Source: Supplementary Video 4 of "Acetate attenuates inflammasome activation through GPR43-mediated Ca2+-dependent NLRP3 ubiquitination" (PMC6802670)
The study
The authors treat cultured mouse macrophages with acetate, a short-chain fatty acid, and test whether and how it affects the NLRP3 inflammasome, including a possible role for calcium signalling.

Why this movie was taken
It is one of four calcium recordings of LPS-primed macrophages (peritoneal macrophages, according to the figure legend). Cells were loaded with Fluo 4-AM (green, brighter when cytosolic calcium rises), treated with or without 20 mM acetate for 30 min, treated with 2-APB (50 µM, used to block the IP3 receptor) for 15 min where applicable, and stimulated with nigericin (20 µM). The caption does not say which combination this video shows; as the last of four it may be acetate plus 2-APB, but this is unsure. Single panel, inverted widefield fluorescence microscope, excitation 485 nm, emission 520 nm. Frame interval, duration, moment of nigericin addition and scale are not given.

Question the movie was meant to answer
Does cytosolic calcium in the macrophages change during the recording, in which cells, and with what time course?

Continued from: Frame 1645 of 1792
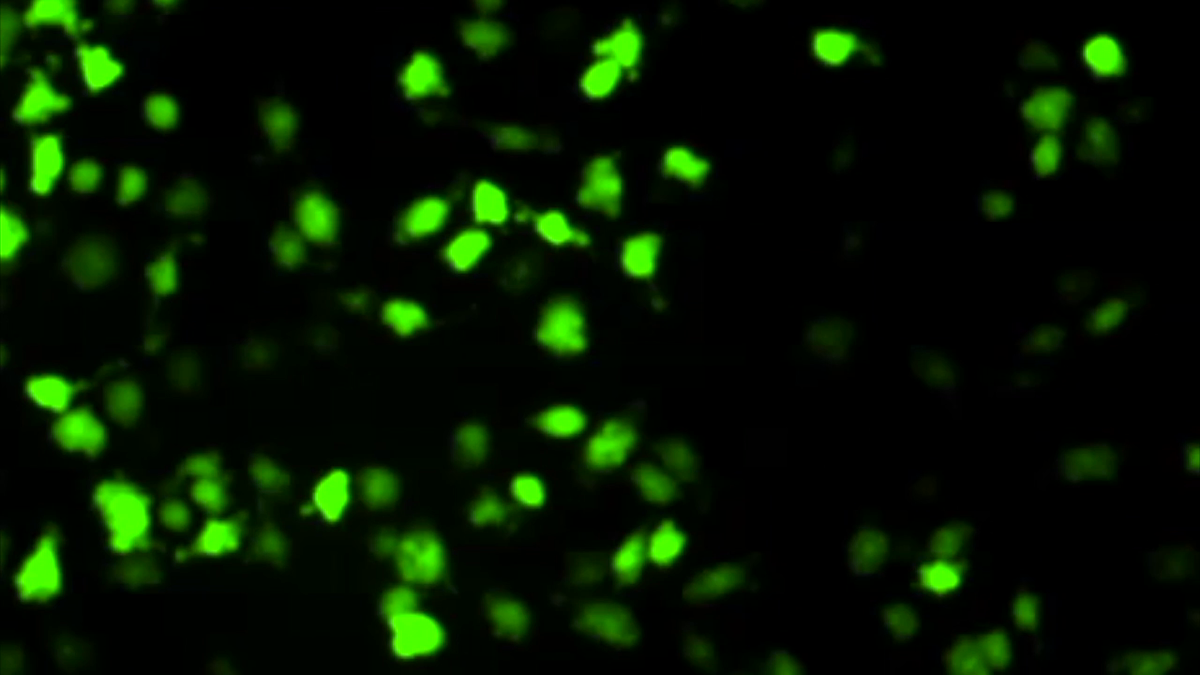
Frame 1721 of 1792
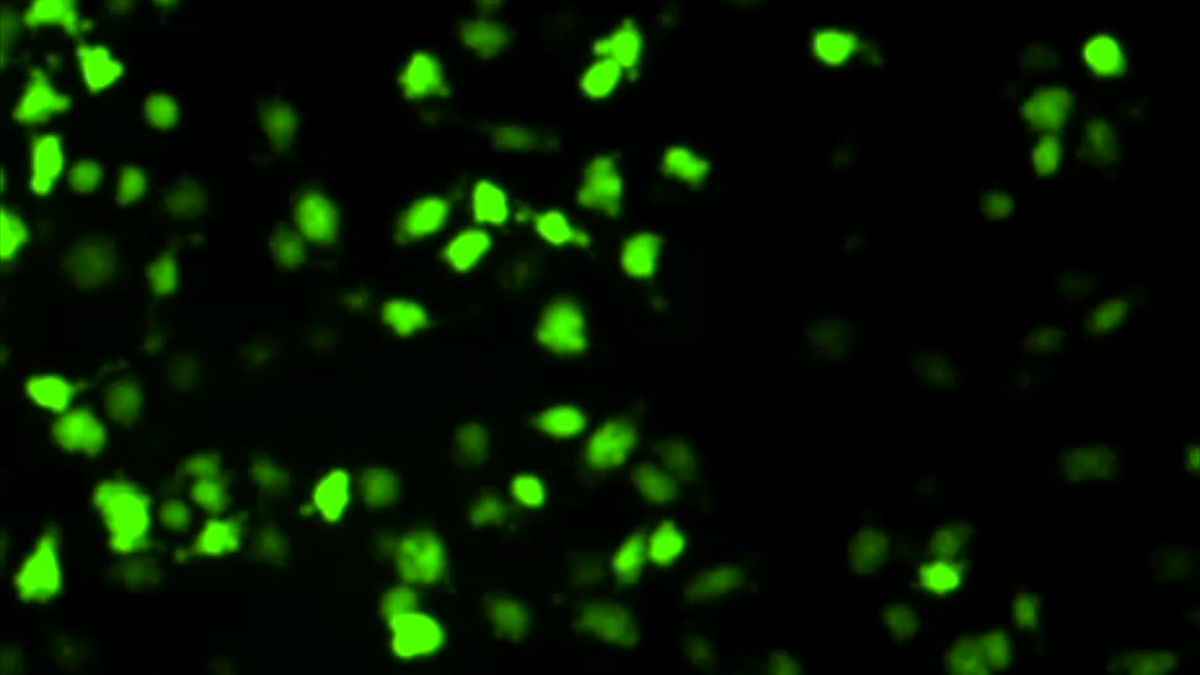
The small rounded macrophage against the mottled cell is finishing its Fluo-4 loss: its faint body dims further, without rebound, to about its own level before nigericin. Dye draining through a permeable membrane and pumps restoring resting calcium both allow this end point, so the leak remains an inference. The lobed cell, which has gone well below its starting level, is the stronger case for lost dye.

The mottled neighbour keeps its signal and patchy texture, so the loss still does not pass on by contact. The angular cell beside the bright oval one falls by another eighth, and the rounded cell above it and the angular cell in the lower-left cluster by about a sixth. Two bright angular cells near the central cluster are also starting to slip by a few per cent, so failures are still beginning late in the response.

Most of the population keeps its raised calcium signal, with no spike or wave.

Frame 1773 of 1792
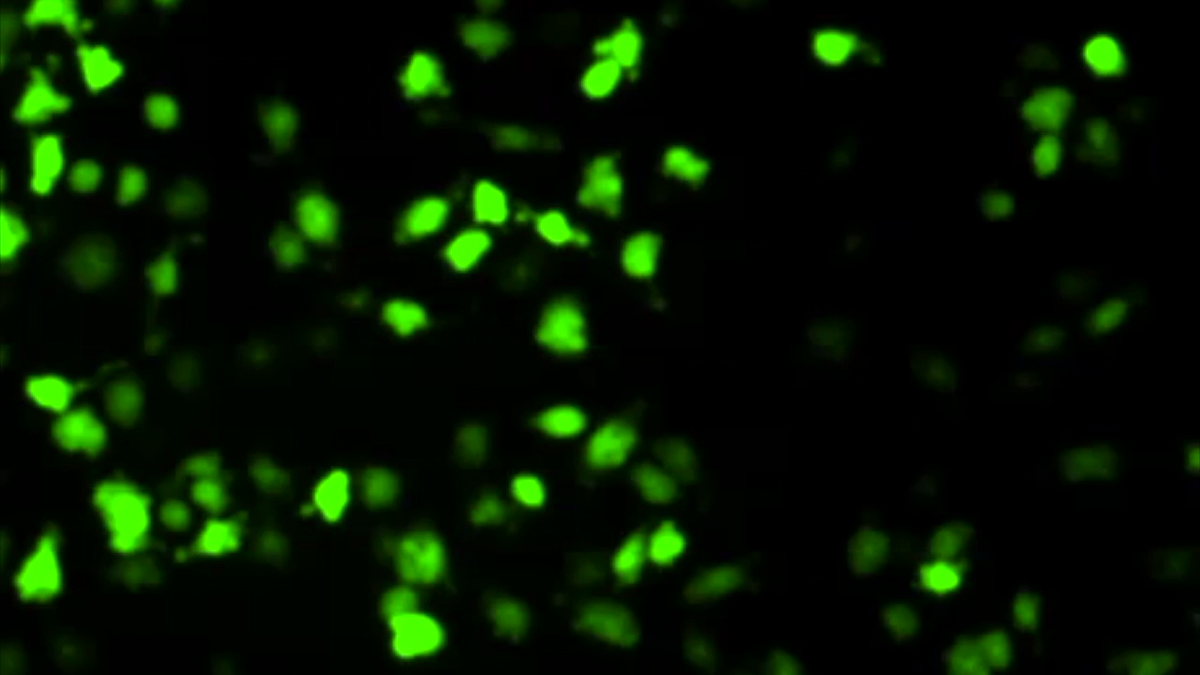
The macrophages end the recording divided between a majority that keep the raised calcium signal of the nigericin response and a minority that have faded. About three quarters retain more than 80% of their peak Fluo-4 signal, so in most cells calcium entry and removal probably remain balanced at a raised level. Nearly one in five has lost more than half of its peak.

Over this last stretch no cell rises, spikes or passes a wave. The angular cell beside the bright oval one, the rounded cell above it and the angular cell in the lower-left cluster fall by about a tenth to a sixth more, while the oval cell and the patchy cell below keep their signal. Two bright angular cells near the central cluster continue to slip. The lobed, isolated and tapered cells stay dark; the lobed one is far below its starting level, as lost dye would leave it.

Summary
Resting macrophages keep cytosolic calcium low by pumping it out of the cell and into the ER. These cells are labelled LPS plus 2-APB, so IP3-driven release and store-operated entry should be reduced. Fluo-4 is steady until nigericin is announced at about frame 142. All cells then dim together by about 15%, probably an optical disturbance from the addition, and afterwards brighten cell by cell. Nearly every cell rises, reaching about three times baseline on average by 376. Centres then stay level while the lit outlines slowly enlarge. From about 550 to 950 some cells make a second rise, and many become knobby. From about 800 onward a minority fade at different times; the lobed cell peaks at 997 and is dim by 1300. A faint haze appears in the medium around and below it as it fades. Slow dye loss through damaged membranes is the likeliest cause.

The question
Mostly answered. Cytosolic calcium probably rises in nearly all macrophages after nigericin, by differing amounts. Half the rise is reached at a median of frame 244 (range 187–295), with no wave and no spatial order. Some cells show a small early rise that partly relaxes first. The raised level lasts to the end in most: 68 of 92 tracked cells keep over 80% of their peak, and 17 lose more than half. Saturation hides the true peaks, and real times are unknown. The paper's other recordings also rise after nigericin, at median peaks of about 3.2-fold (LPS alone), 2.3-fold (acetate) and 2.7-fold (acetate plus 2-APB), against about 4-fold here. 2-APB thus did not visibly blunt the response in this field. With one field each, different baselines and clipping, finer ranking is unsafe.

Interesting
First, a second rise may precede failure. Of 12 cells that climbed again after a level stretch, 8 later lost more than a fifth of their peak, against 16 of the other 80. Calcium flooding through an opening membrane before the dye escapes would give this sequence. Confidence is low to moderate, because a late peak itself enlarges the later fall. Propidium iodide with a ratiometric calcium dye, in wild-type and gasdermin D-deficient cells, would test it.

Second, unsaturated cells enlarge their lit outline by about two thirds between 376 and the end, with flat centres. Swelling or spreading could cause this; in other macrophages swelling follows gasdermin D permeabilisation (PMC5682879), but most cells here keep their dye. Confidence is moderate for the change and low for its cause. Volume imaging with and without raised extracellular potassium would separate them.

Third, this field keeps its dye longest. By 900 movie frames after nigericin, 4% of cells had fallen below half their peak, against 32% with LPS alone, 69% with acetate and 92% with both. 2-APB may delay permeabilisation without acetate, but field-to-field variation or differing acquisition rates could also explain it. Confidence is low. Replicate timed recordings with a membrane-integrity dye would test it.

